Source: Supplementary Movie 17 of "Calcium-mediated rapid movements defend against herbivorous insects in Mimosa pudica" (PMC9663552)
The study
The authors made transgenic M. pudica expressing the cytosolic calcium indicator GCaMP6f, and combine calcium imaging, surface electrical recording, drug treatments and genome editing to study how leaves respond to touch, wounding and insects.

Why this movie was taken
It films a live grasshopper (Acrida cinerea) on a leaf of the GCaMP6f plant, with no drug treatment mentioned. Single panel, wide-field fluorescence in pseudocolour; no colour key is visible, but purple appears to be low signal and red to yellow-white high. GCaMP6f gets brighter when cytosolic calcium rises. The grasshopper is naturally fluorescent, so its brightness is not a calcium signal. Leaflets sit in pairs along a stalk (rachilla); the base of each leaflet is the tertiary pulvinus, a motor organ. According to the caption, a white arrow marks the feeding site. The printed clock runs from 0.0 to 30.1 s over 175 frames, about 0.17 s apart on average. No scale bar is visible in the frames checked.

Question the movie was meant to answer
What happens, if anything, to the calcium signal and to the leaf while a grasshopper feeds, and where and when?

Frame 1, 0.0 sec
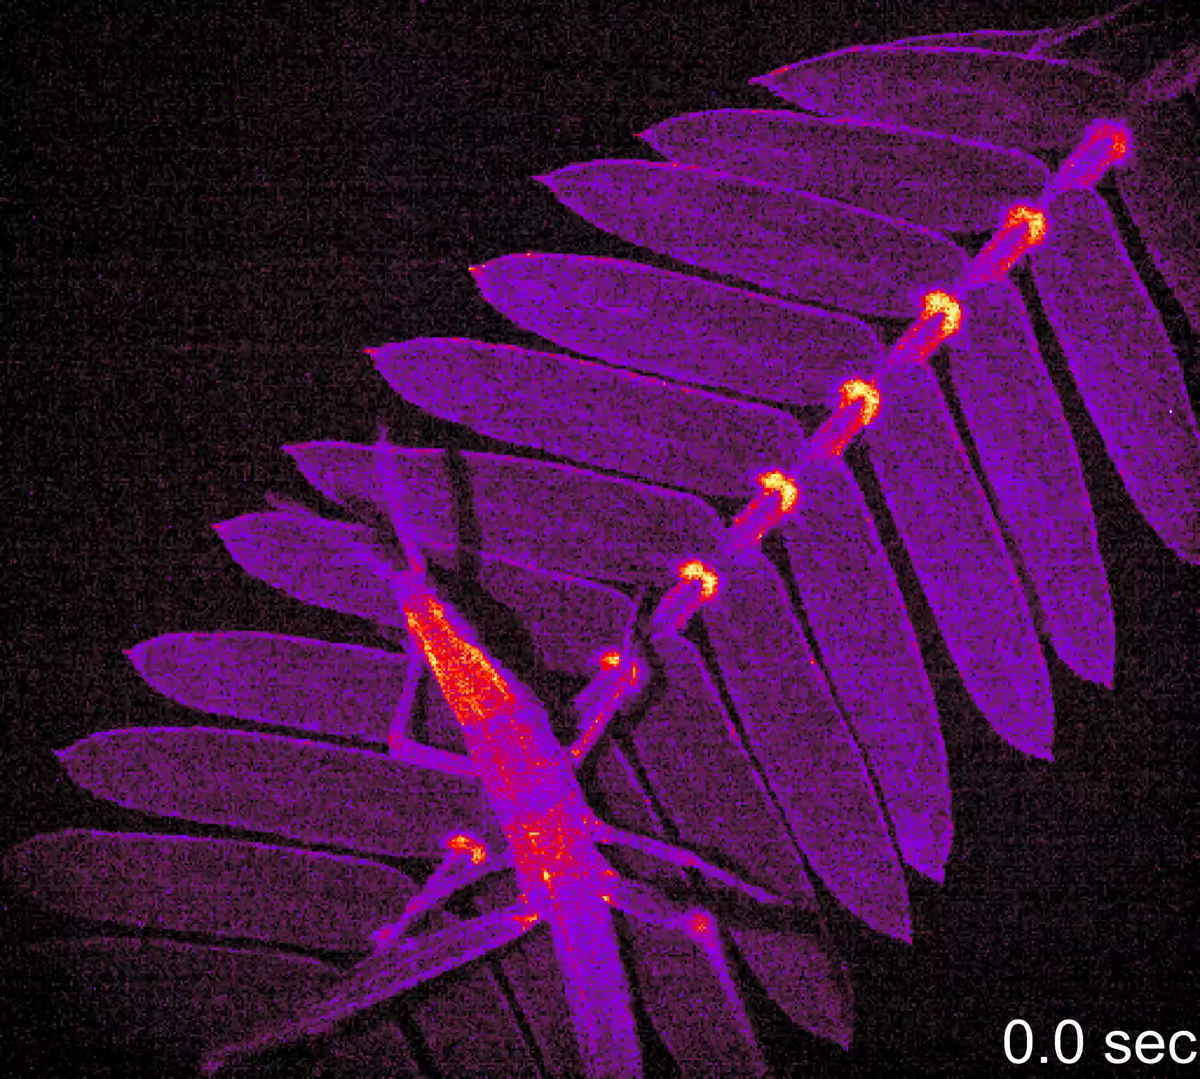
The leaf is at rest with its leaflets spread, although a grasshopper already stands across the rachilla with its head over the leaflets on one side. Each leaflet hinges on a tertiary pulvinus, where motor cells hold the blade open by turgor. From other work on Mimosa, touch or wounding can trigger electrical and cytosolic calcium signals that reach the pulvini. Motor cells on the upper side then lose ions and water and shrink, folding paired leaflets upward and together within seconds.

GCaMP6f lets us ask whether biting starts a calcium rise, whether it travels through the blade and rachilla, and whether it reaches each pulvinus before that leaflet moves. At present, the blades give a low, fairly even signal with no bright focus or spreading front, and no feeding site is marked or evident. The insect's weight and footholds are therefore not accompanied by a visible calcium rise at this instant.

The pulvini already stand out as bright crescents along the rachilla, yet their leaflets are open, so this brightness alone does not signify a response. It may reflect small, cytoplasm-rich cells, strong reporter expression, autofluorescence or higher resting calcium; a single-intensity indicator cannot separate these. The meaningful evidence will be change from this baseline.

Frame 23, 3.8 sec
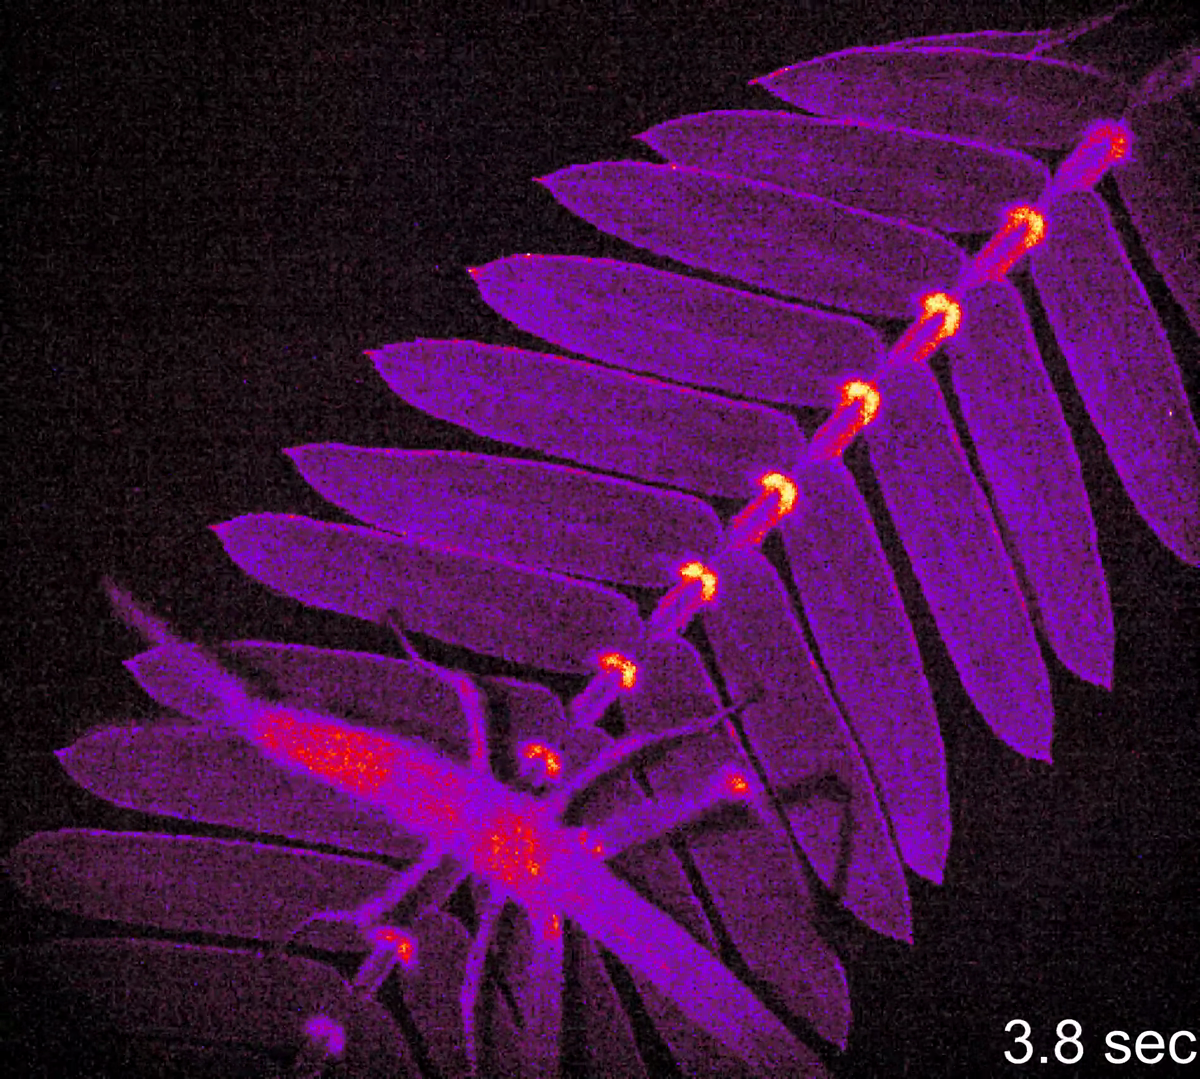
The leaf stays at rest while the grasshopper turns and steps across it, so walking contact has not set off a visible leaf-wide response. The insect swings its head to neighbouring leaflets on the same side and shifts its legs across blades and rachilla, yet the leaflets stay spread and no calcium rise or travelling front appears above the flicker.

Bright pulvini emerging near the insect are not newly activated: as its body and legs move, they uncover crescents at the regular spacing of the leaflet bases, while another pulvinus disappears beneath the body. The bright spot moving with the hind leg belongs to the insect.

These footsteps probably deform the tissue too gently, or in the wrong places, to open enough mechanosensitive channels and depolarise cells to the threshold for an action potential. Reduced sensitivity after earlier contact is also possible. No bite or damaged margin is yet visible, so the response to feeding remains untested.

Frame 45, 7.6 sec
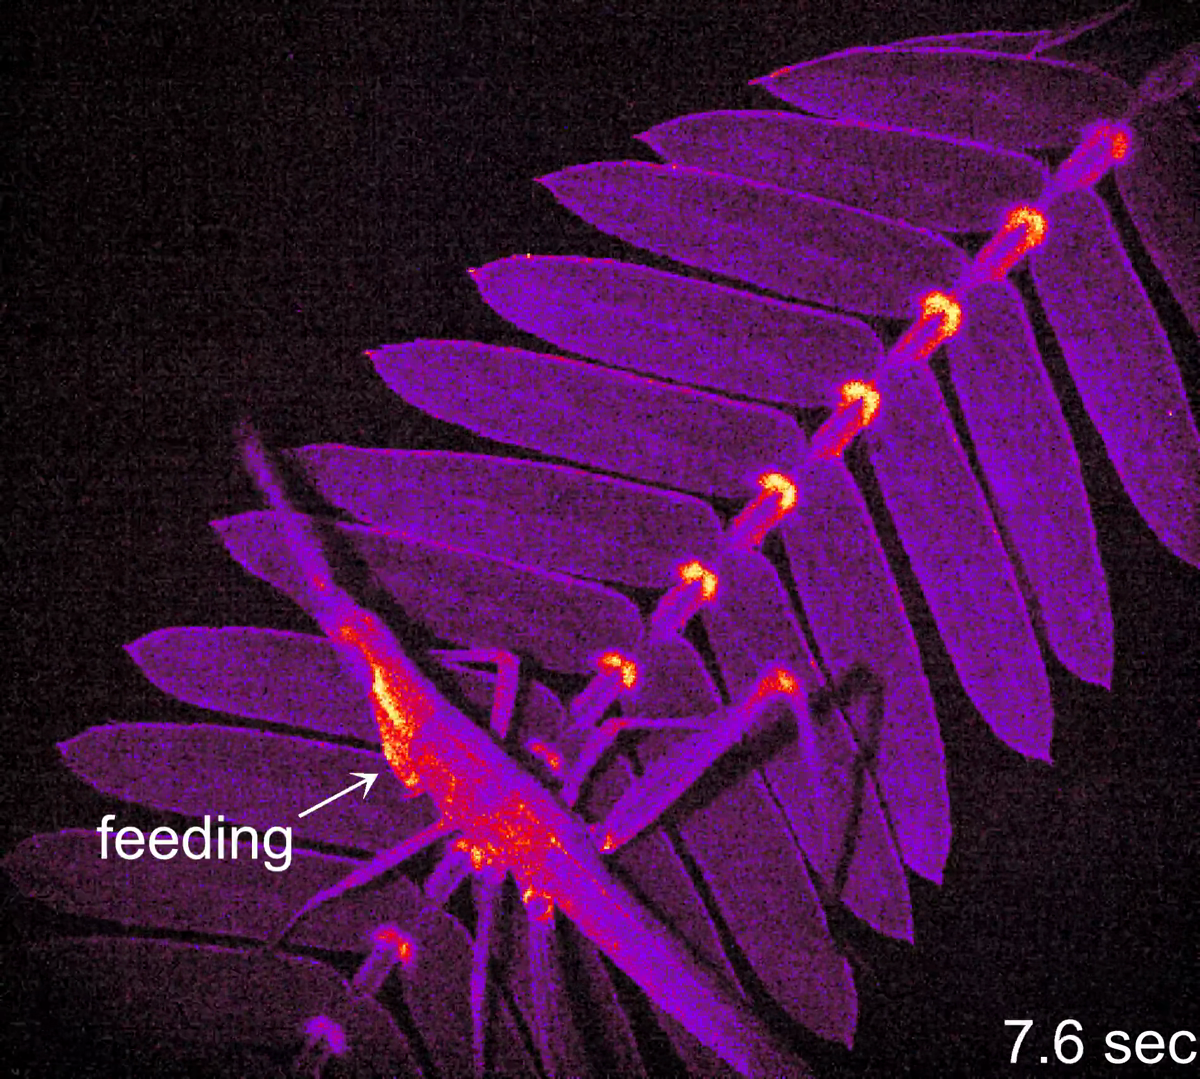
The leaf remains at rest through the marked feeding, which lasts from 5.0 to 7.6 s. The grasshopper swings its head along the rachilla at about 4.5 s, plants its legs and settles. Its mouth end then rests on one leaflet about a quarter of the way out from its base, and that leaflet's pulvinus lies hidden under the insect's body. More than two seconds after the mark appears, no calcium rise spreads through the exposed part of this blade, the visible pulvini keep their baseline brightness, and the leaflets stay open.

The brilliant streak along the head is probably insect fluorescence: it was already there before the mark, moves with the head and strengthens as the head turns its side to view. The head also hides the bite and the stretch of midrib leading to the pulvinus, so a rise there could be missed.

The mandibles may only be gripping, or may have crushed too few cells, or a signal may be on its way unseen. In Arabidopsis, amino acids released from wounds open glutamate receptor-like channels and drive calcium waves (PMC9586480). In a companion movie of a Mimosa leaflet cut near its tip, calcium takes about 17 s to creep down the midrib to the base, so two seconds of silence is not yet a failure.

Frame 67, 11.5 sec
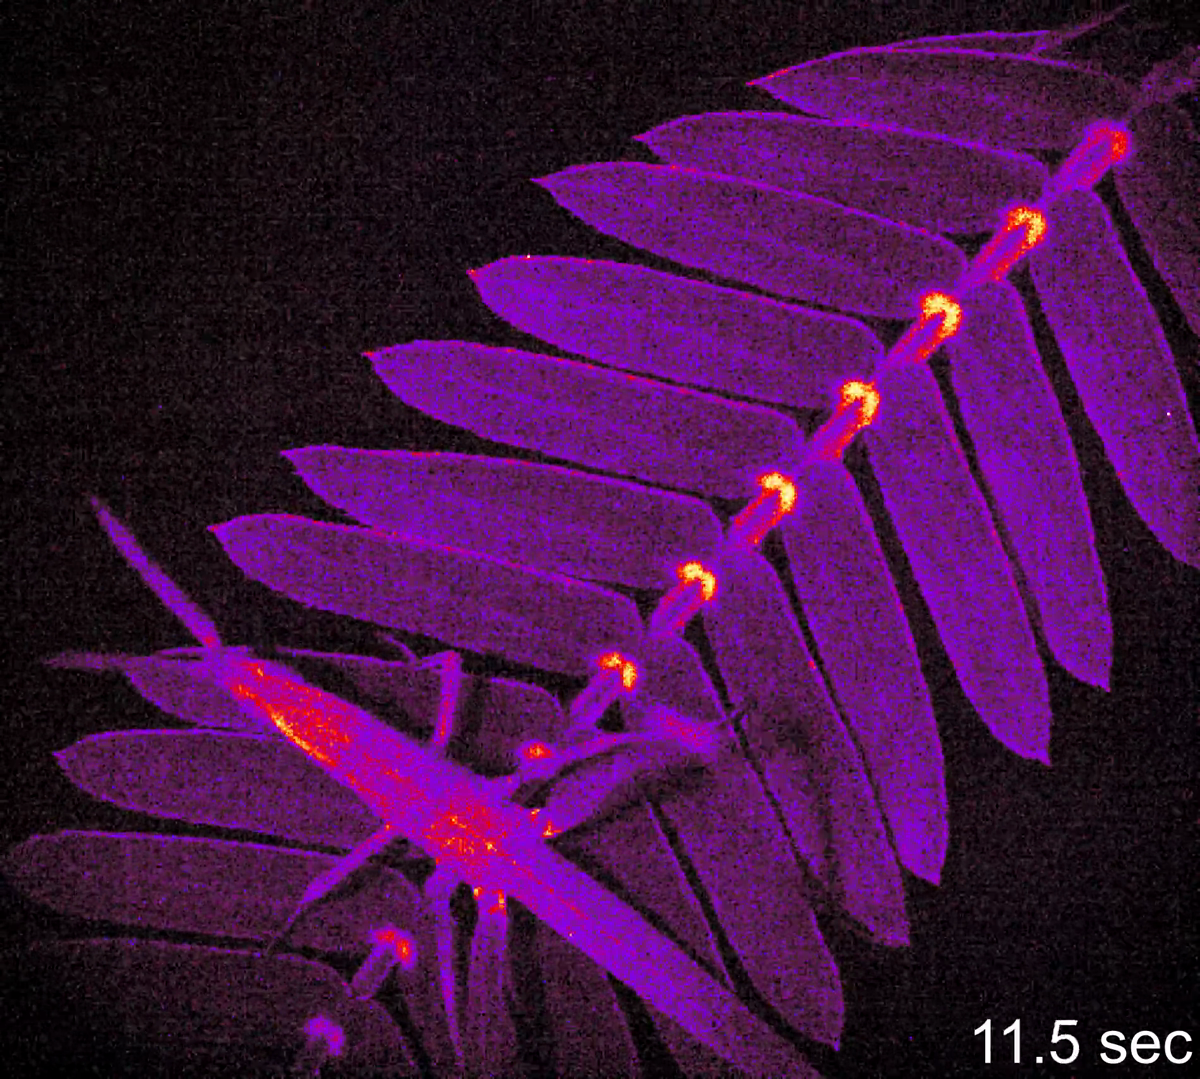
The leaf stays at rest, so the marked feeding has not produced a visible travelling response more than six seconds after it was first marked. The grasshopper swings its head away from that posture between 8.3 and 8.8 s and then holds its new one. The exposed part of the bitten leaflet shows no rise or spreading front, the exposed pulvini keep their baseline crescents and the leaflets remain open. The marked spot and that leaflet's pulvinus still lie under the insect, so a small local rise or wound could be hidden.

The bright head streak fades and changes shape as the head turns, strengthening the case for insect fluorescence. From about 11.3 s a repositioned leg partly covers one pulvinus, so its smaller crescent is not a calcium fall. Leaflets near that leg shift slightly, probably pushed or unloaded, since their pulvini show no accompanying rise.

The injury may have been below threshold, if cells were cut at all. Equally, a wound signal may still be travelling slowly inside the leaflet. Wounding in Mimosa can start a variation potential, tied to chemicals moving in the xylem and slower than an action potential (PMC7284940). The silence so far cannot separate these.

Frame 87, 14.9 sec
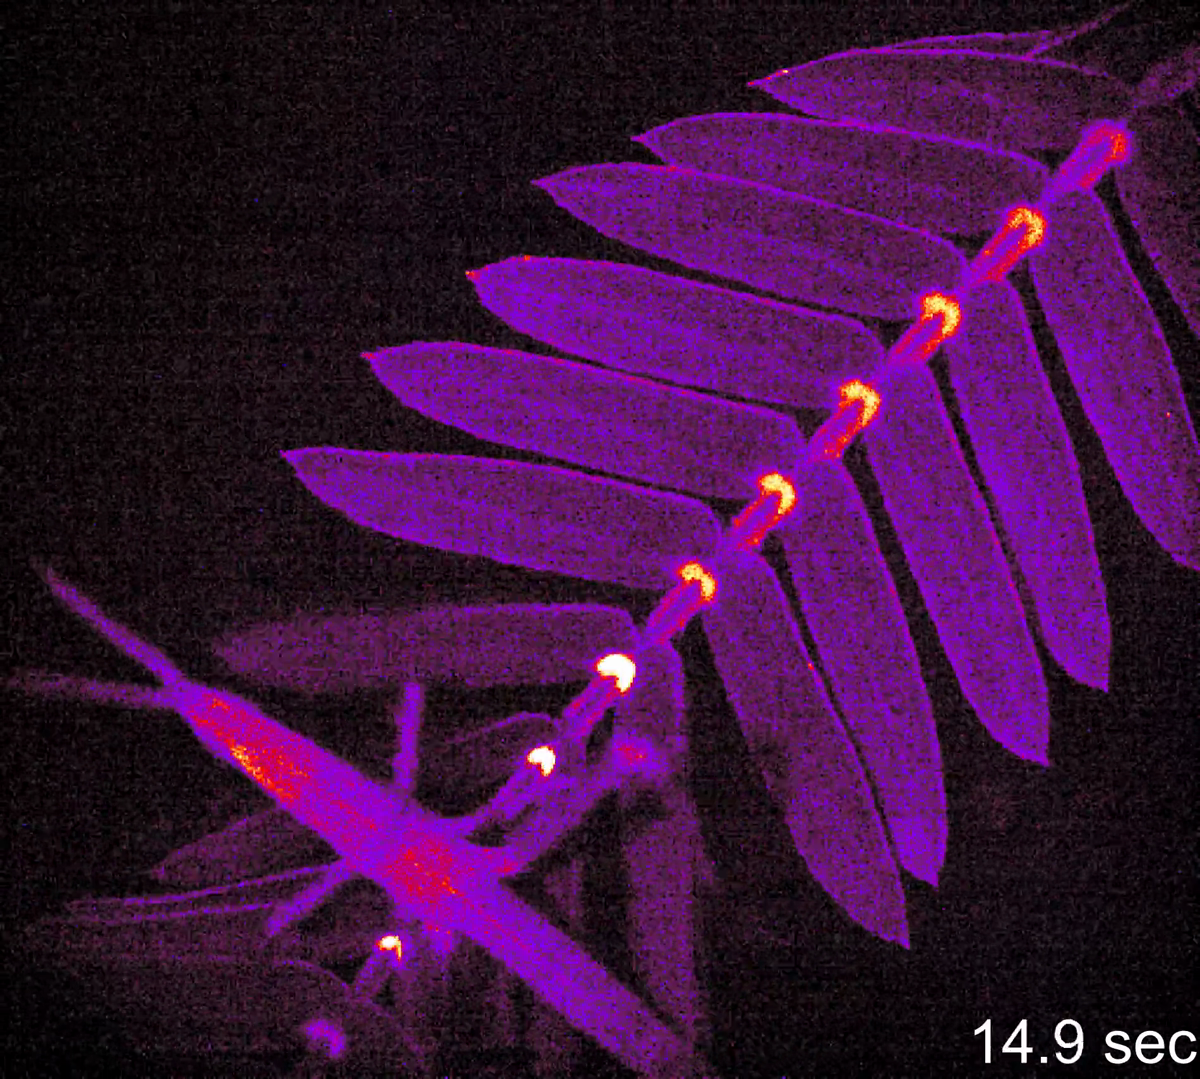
The leaf has now responded, starting at the bitten leaflet: a calcium signal passes from pulvinus to pulvinus in both directions along the rachilla, and leaflets fold behind it. The leaflet that carried the feeding mark tilts first, from about 11.8 s. Its pulvinus lies under the insect, so its activation is hidden. The grasshopper also replanted a hind leg at about 11.3-11.6 s, so pushing or leg contact remains possible.

The pulvini on either side of the hidden one then flare almost together, at 13.7 s on one side and 13.9 s on the other. This symmetry places the origin at or near the base of the bitten leaflet. The next pulvinus away from the insect flares at 14.4 s. One half of its crescent lights first and the other follows by 14.6 s, so the two leaflets of a pair can be triggered separately.

At that pulvinus the leaflets are still open when calcium rises. They begin lifting by 14.6 s and are mid-fold at 14.9 s, so calcium leads movement by about 0.2 s. Calcium probably helps open anion channels, driving ion and water loss from motor cells. Beyond, pulvini stay at baseline and leaflets open. No front crosses the exposed blades, so the signal probably runs in the rachilla.

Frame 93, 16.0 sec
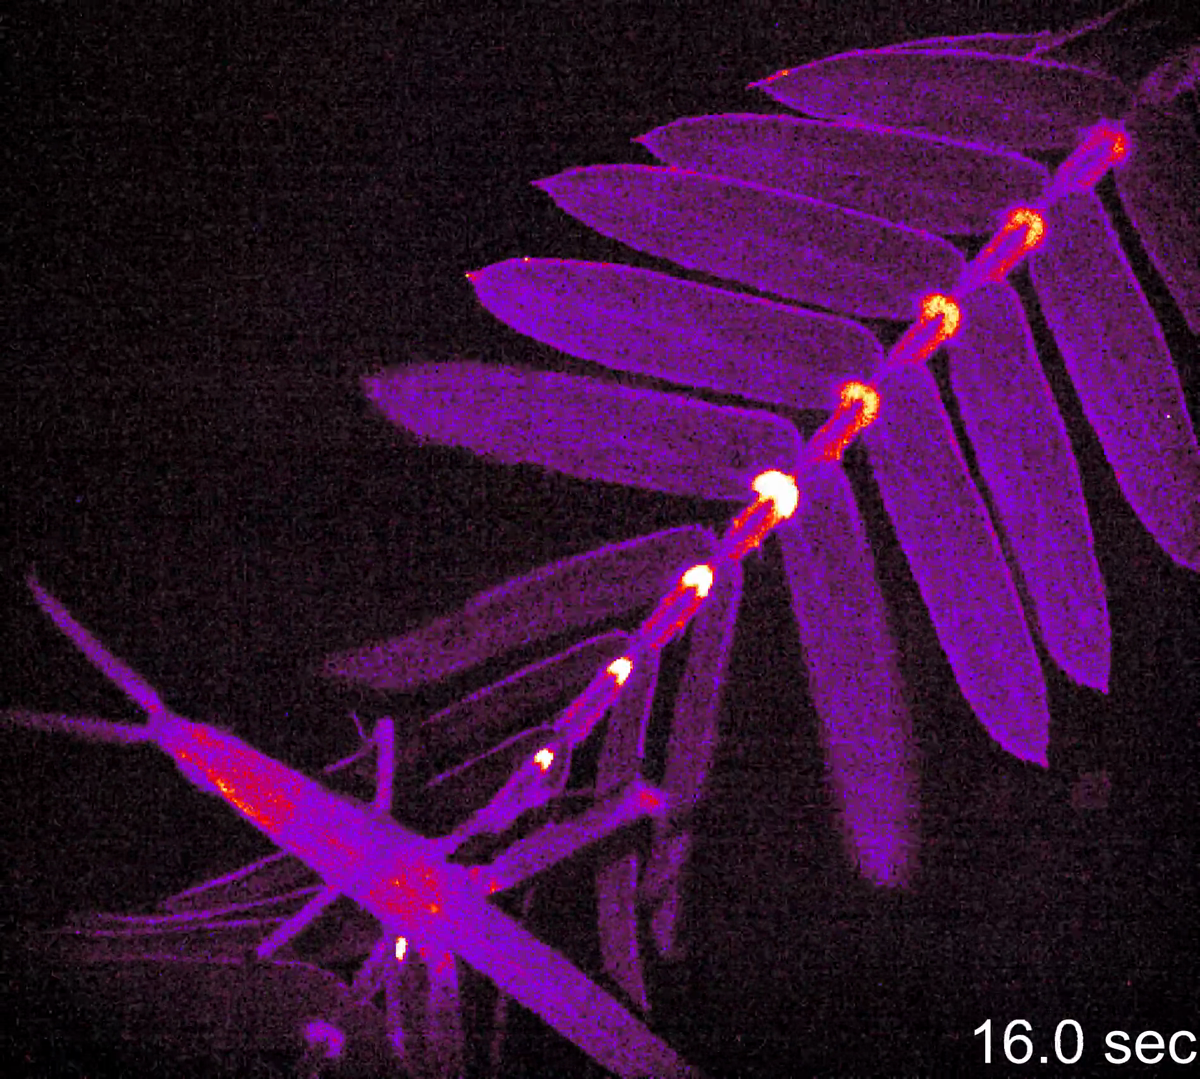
The leaf is relaying the alarm at a steady pace away from the grasshopper, probably toward the rachilla's base, since the leaflets angle toward its tip. The next pulvinus flares at 15.1 s and the one after at 15.8 s, so each step takes about 0.7 s, similar to the preceding step.

Between pulvini the rachilla itself brightens weakly. The exposed stretch just short of the second of these pulvini rises clearly by about 15.6 s, just before that pulvinus flares, and the stretch ahead of it begins to rise at about 16.0 s. This is probably calcium in the conducting tissue, although leaflets behind lift at nearly the same time and may uncover some of it. The flares saturate the display, so whether each is as strong as the last cannot be judged. A self-renewing action potential and a slower, wound-linked variation potential both remain possible; Mimosa has both (PMC7284940).

Each pulvinus flares while its leaflets are still open, and both blades begin lifting by the next frame, within about 0.2 s. Folding continues for much longer, probably as motor cells lose ions and water. Folded pulvini remain bright, but their spots shrink; calcium may be falling, or the closing leaflet bases may hide them. Pulvini farther ahead remain at baseline.

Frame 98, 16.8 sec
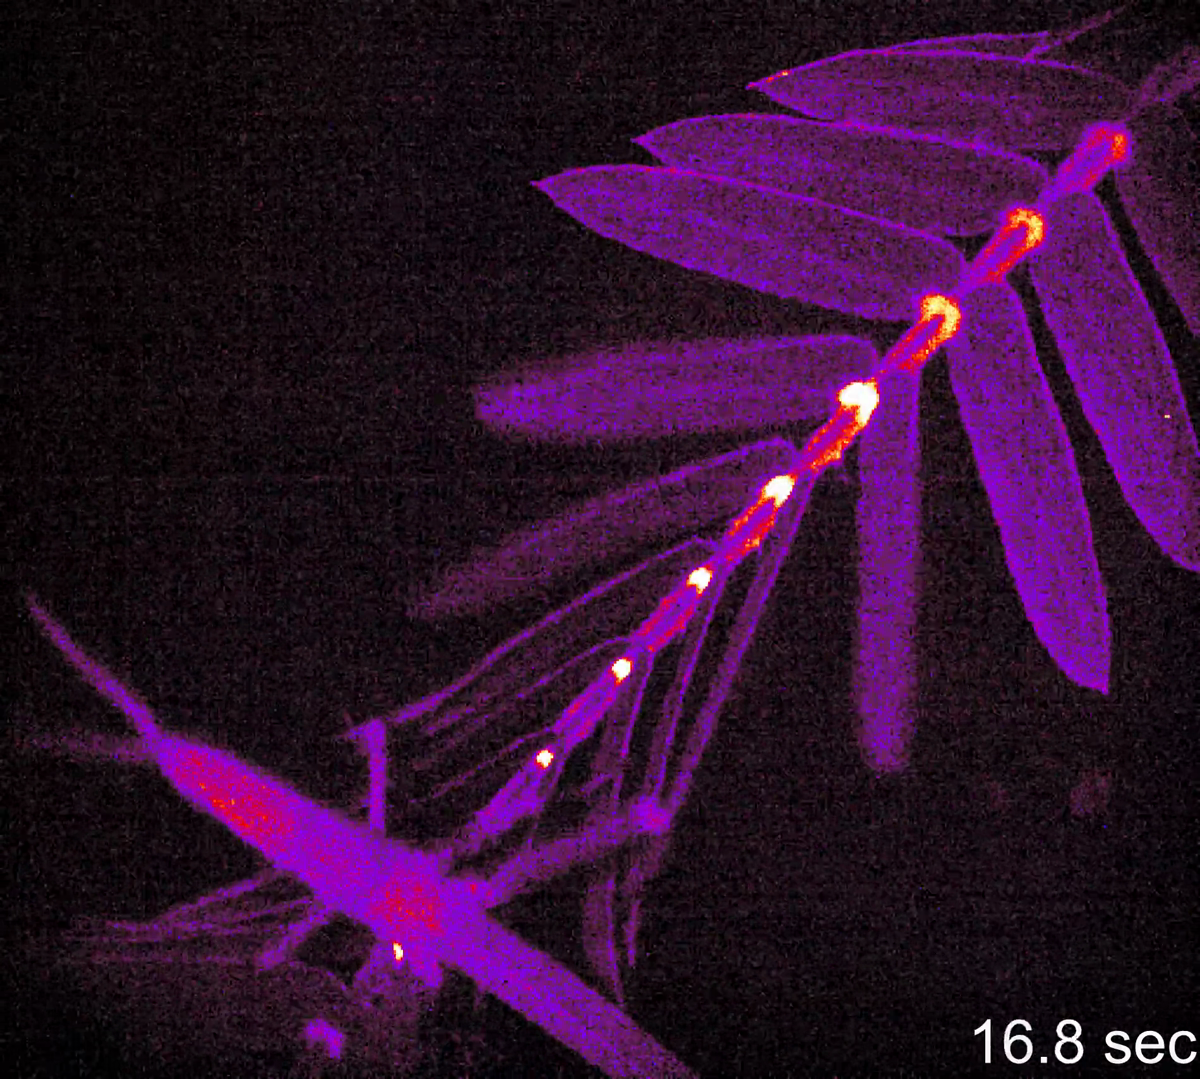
The leaf passes the signal one more pulvinus away from the grasshopper. That pulvinus is at baseline at 16.1 s and flares by 16.3 s, about half a second after the previous one. This is slightly shorter than the earlier steps, but frame spacing is too coarse to call it acceleration. The exposed rachilla had begun to brighten just short of it at about 16.0 s. From 16.6 s the same weak rise appears in the next stretch, while the pulvinus at its far end is still quiet at 16.8 s. The rachilla signal therefore seems to run slightly ahead of the flares.

Calcium again comes before movement: the leaflets are open when the pulvinus flares, both start lifting by 16.5 s, and they are steeply raised at 16.8 s. The pair behind is still closing after roughly 0.8 s, so relay outpaces folding and neighbouring pairs occupy successive stages. Fast calcium entry or release probably triggers the slower loss of ions and water.

Each bright patch narrows as its leaflets rise, which favours motor-cell shrinkage or shading by the closing bases over calcium recovery alone. The pulvinus nearest the insect is still bright about 3 s after flaring, so calcium probably remains elevated there.

